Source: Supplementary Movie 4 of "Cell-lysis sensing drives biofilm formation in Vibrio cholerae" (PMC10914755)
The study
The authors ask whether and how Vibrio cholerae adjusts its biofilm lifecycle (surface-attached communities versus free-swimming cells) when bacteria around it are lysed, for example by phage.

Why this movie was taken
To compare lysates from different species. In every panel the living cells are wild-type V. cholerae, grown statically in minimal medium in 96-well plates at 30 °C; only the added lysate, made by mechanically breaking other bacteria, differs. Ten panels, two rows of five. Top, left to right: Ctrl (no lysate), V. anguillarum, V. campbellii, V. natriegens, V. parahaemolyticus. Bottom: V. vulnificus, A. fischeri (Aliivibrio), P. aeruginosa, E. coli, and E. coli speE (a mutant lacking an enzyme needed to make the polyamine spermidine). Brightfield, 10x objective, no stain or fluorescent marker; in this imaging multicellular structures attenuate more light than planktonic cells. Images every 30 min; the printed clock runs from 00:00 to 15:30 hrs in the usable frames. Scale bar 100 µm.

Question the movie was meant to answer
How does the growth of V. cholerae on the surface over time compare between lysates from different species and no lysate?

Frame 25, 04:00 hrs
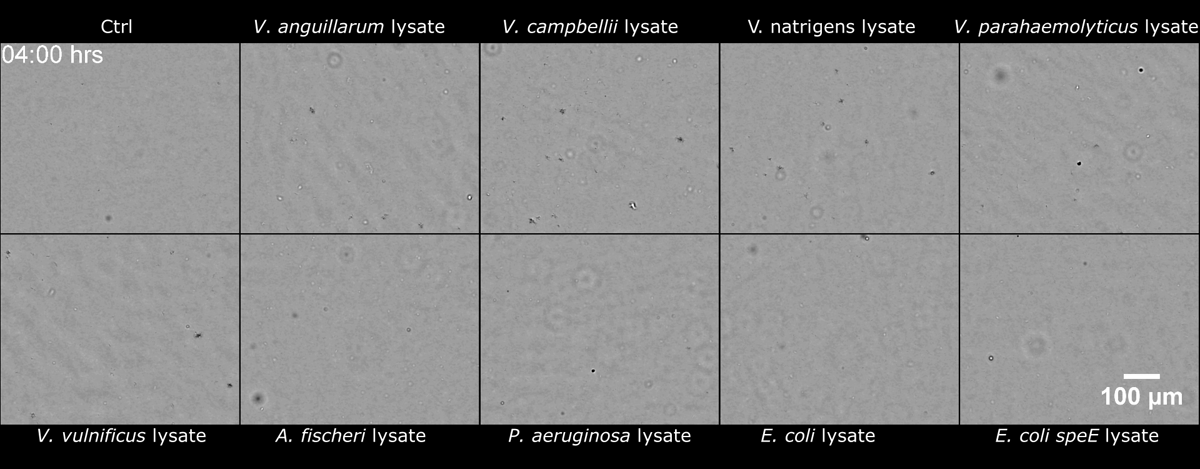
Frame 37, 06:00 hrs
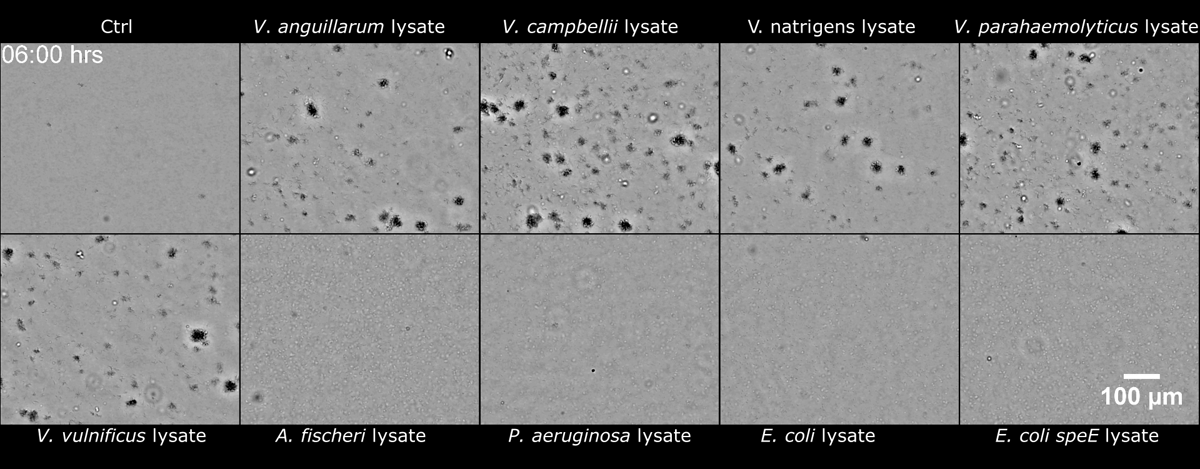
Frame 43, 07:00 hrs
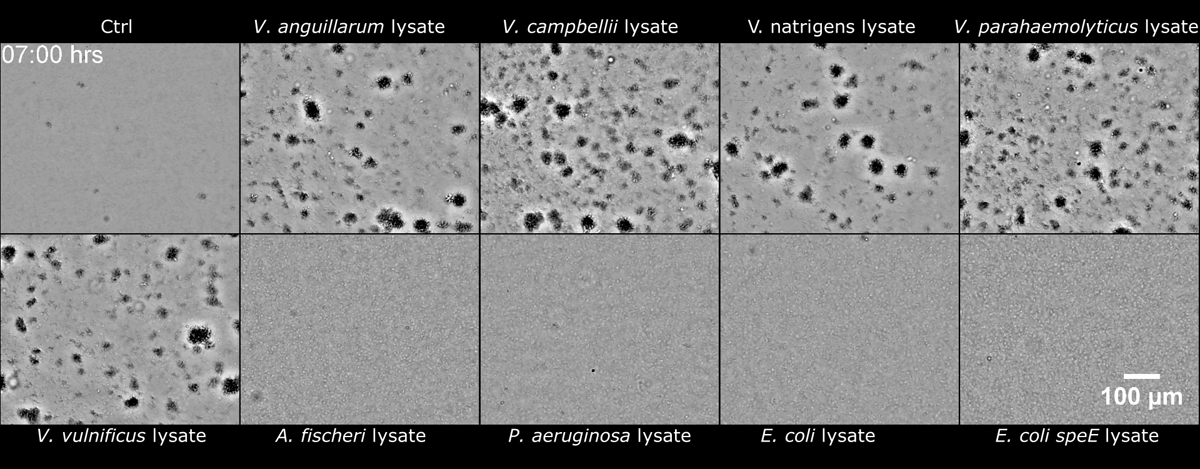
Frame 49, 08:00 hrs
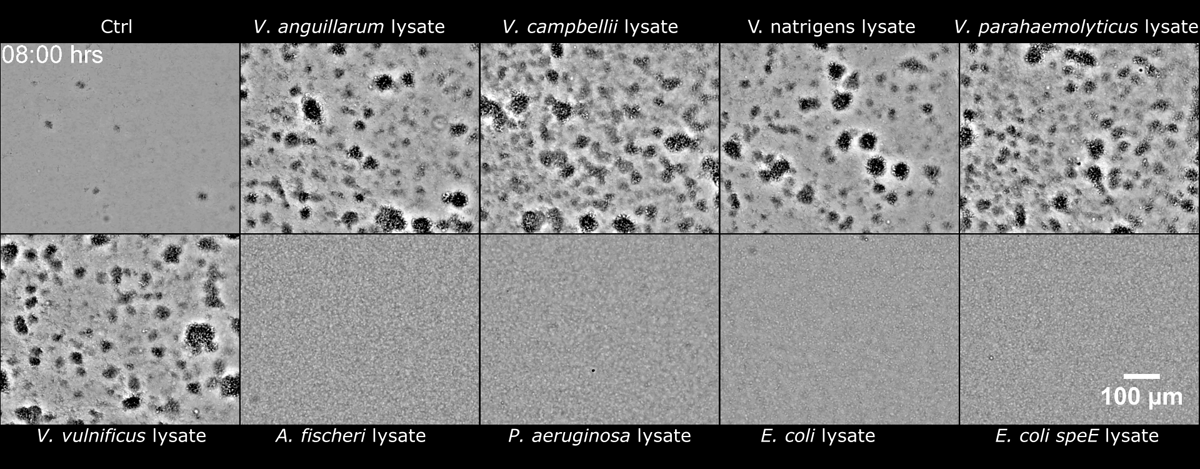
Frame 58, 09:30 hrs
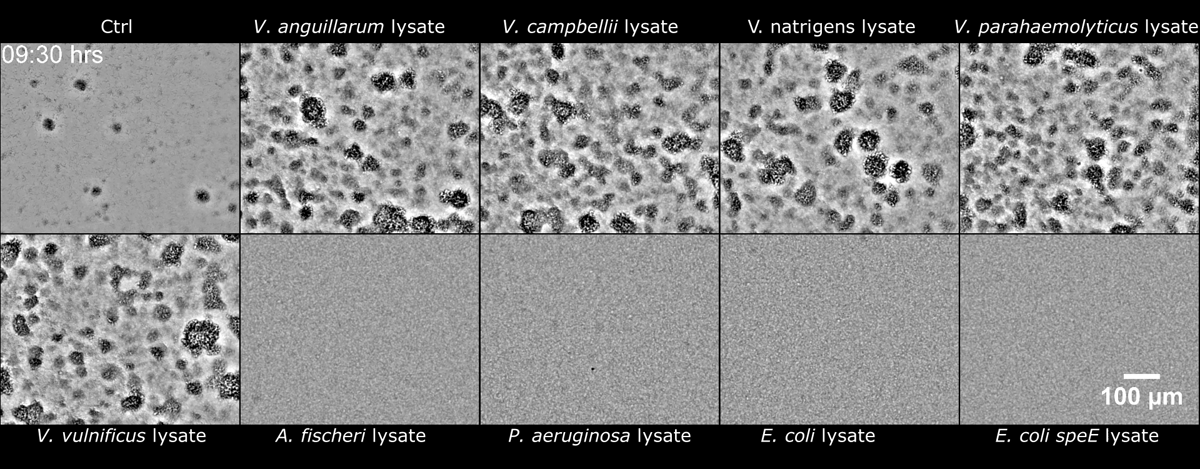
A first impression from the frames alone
Lysate of the close relative A. fischeri acts like lysate of distant species. Seen: all five Vibrio lysates give dense clusters, while A. fischeri gives only grain, which appears early (from about 05:00). Its grain shows that cells probably grow well there. Inference: the response follows a particular metabolite rather than general relatedness. Low norspermidine in A. fischeri is the simplest guess, but the movie does not show it, and an A. fischeri inhibitor would look the same.

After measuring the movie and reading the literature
A. fischeri lysate suppresses cholera biofilm, already reported
Cholera bacteria given broken cells of the related species A. fischeri multiply but make no surface clusters, fewer even than with no lysate; the paper already plots this, predicts that A. fischeri lacks the inducing molecule, and proposes an unidentified repressing signal.

The observation is real and is already in the source paper. V. cholerae given any of 5 Vibrio lysates covers 41-43% of the field with clusters at peak; the untreated control reaches 18.5%. With A. fischeri lysate no cluster appears: the apparent 0.4% is debris present at time zero, and subtracting the first image leaves 0-4 objects against 83-111 in Vibrio panels and 76 in the control. The other 3 non-Vibrio panels behave alike. This is one field per condition, backed by three replicates in Fig. 4B.

The cells are not failing to grow. Specks multiply in the A. fischeri panel from about 05:00 and fill the field by about 07:00. This is not special to A. fischeri: grain doubles at 5.9-6.9 h in 9 of 9 lysate panels and at 9.9 h in the control, although clusters contribute to it in the Vibrio panels. All 3 lysate panels of Movie 2 show a similar lead. That lysate feeds the cells is an inference.

The first reader proposed that the response follows a metabolite, not relatedness, with low norspermidine the simplest guess. The direct tests, measuring polyamines in A. fischeri lysate or adding norspermidine back, were not found and cannot be done from the movie. Indirect support is good: the paper predicts A. fischeri to be a non-producer, and its supplementary table lists the norspermidine enzyme in four other Aliivibrio but not fischeri.

The guess is incomplete, however. Lysate of V. cholerae unable to make norspermidine permits a roughly control-sized biofilm (Fig. 2B), whereas A. fischeri lysate gives about a tenth of control (Fig. 4B). Missing norspermidine explains the lost boost, not the lost baseline, so a repressing activity is likely. Against this, in the single Movie 2 field the norspermidine-free lysate also cut coverage (4.1% against 21.7%), so I put a separate repressor at only about 60%. Pure spermidine can repress, but E. coli lacking speE still represses; spermidine remains untested for A. fischeri.

The text lists A. fischeri among the non-producers, says their lysates repress biofilm altogether, cites this movie and proposes an unknown signal. What remains is small: the growth lead makes the no-lysate control imperfectly matched, and lysate of A. logei or A. salmonicida would be the decisive comparison. A 2025 paper found E. coli and P. aeruginosa lysates induce V. cholerae biofilm in flow chambers, so repression by those donors may depend on conditions. Low score: real, already reported.

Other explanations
A. Absence of norspermidine alone (about 15%). For: evidence under (1), and the Movie 2 delta-nspC field is below untreated (4.1% vs 21.7%). Against: A. fischeri is well below control while delta-nspC lysate peaks near control in the replicated plot. 
B. Faster growth on lysate nutrients brings early high density and quorum-sensing repression (about 20% as main cause of the repression). For: 9 of 9 lysate panels in Movie 4 and 3 of 3 in Movie 2 have earlier grain than control; quorum sensing represses biofilm. Against: delta-nspC lysate has a similar head start (grain 2.5 at 5.5 h; untreated passes this between 8.5 and 9 h) yet peaks near control in Fig. 2B. Not tested with quorum-sensing mutants.
C. V. cholerae killed or not growing (<3%): specks multiply and fill the field. Lysate debris as the source of grain: grain stays at baseline for about 4 h.
D. Surviving A. fischeri donors make the grain (<5%): near-total lysis and 0.45 um filtration; the movie cannot identify cells.
E. Focus or display artefact (<3%): control clusters are detected by the same measure and Fig. 4B agrees. 
F. Dose or strain effect: untested; only strain ES114.

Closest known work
PMC10914755 (opened; source, nearest): same experiment, same panel, same conclusion. Left over: growth timing across lysates, and the within-Aliivibrio contrast, which is in its supplementary table but not remarked on in the text I read.
PMC11726461 (opened, passages; 2025): V. cholerae forms 3D biofilm with kin and non-kin lysates including E. coli and P. aeruginosa after 3 h in flow chambers (10^10 lysed cells/ml); opposite direction for those two donors, different set-up; my search for 'fischeri' returned no passage. It also reports that lysate slightly raises growth rate, so the head start is not new in kind.
PMC8079147 (opened, passages): pure norspermidine promotes, pure spermidine represses biofilm; not species lysates in the passages read.
PMC6872173 (opened, passages): exogenous AI-2 represses biofilm.
PMC9578409 (opened, passages): AI-2 alone represses, with norspermidine it synergises.
PMC11531321 (opened, passages): known norspermidine pathway is mainly in Vibrionales; no fischeri passage returned.

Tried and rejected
Small clusters hidden by the A. fischeri grain: none, 0-4 new objects. Grain uniquely early in A. fischeri: rejected, V. campbellii, V. parahaemolyticus and speE are within 0.2 h. Repeated frames inflating counts: removed. Movie 3 (phage) and Movie 5 (other recipients) do not test foreign lysates on V. cholerae. Searches for A. fischeri norspermidine or lysate gave only the source as directly relevant; an absence in this search is weak evidence.

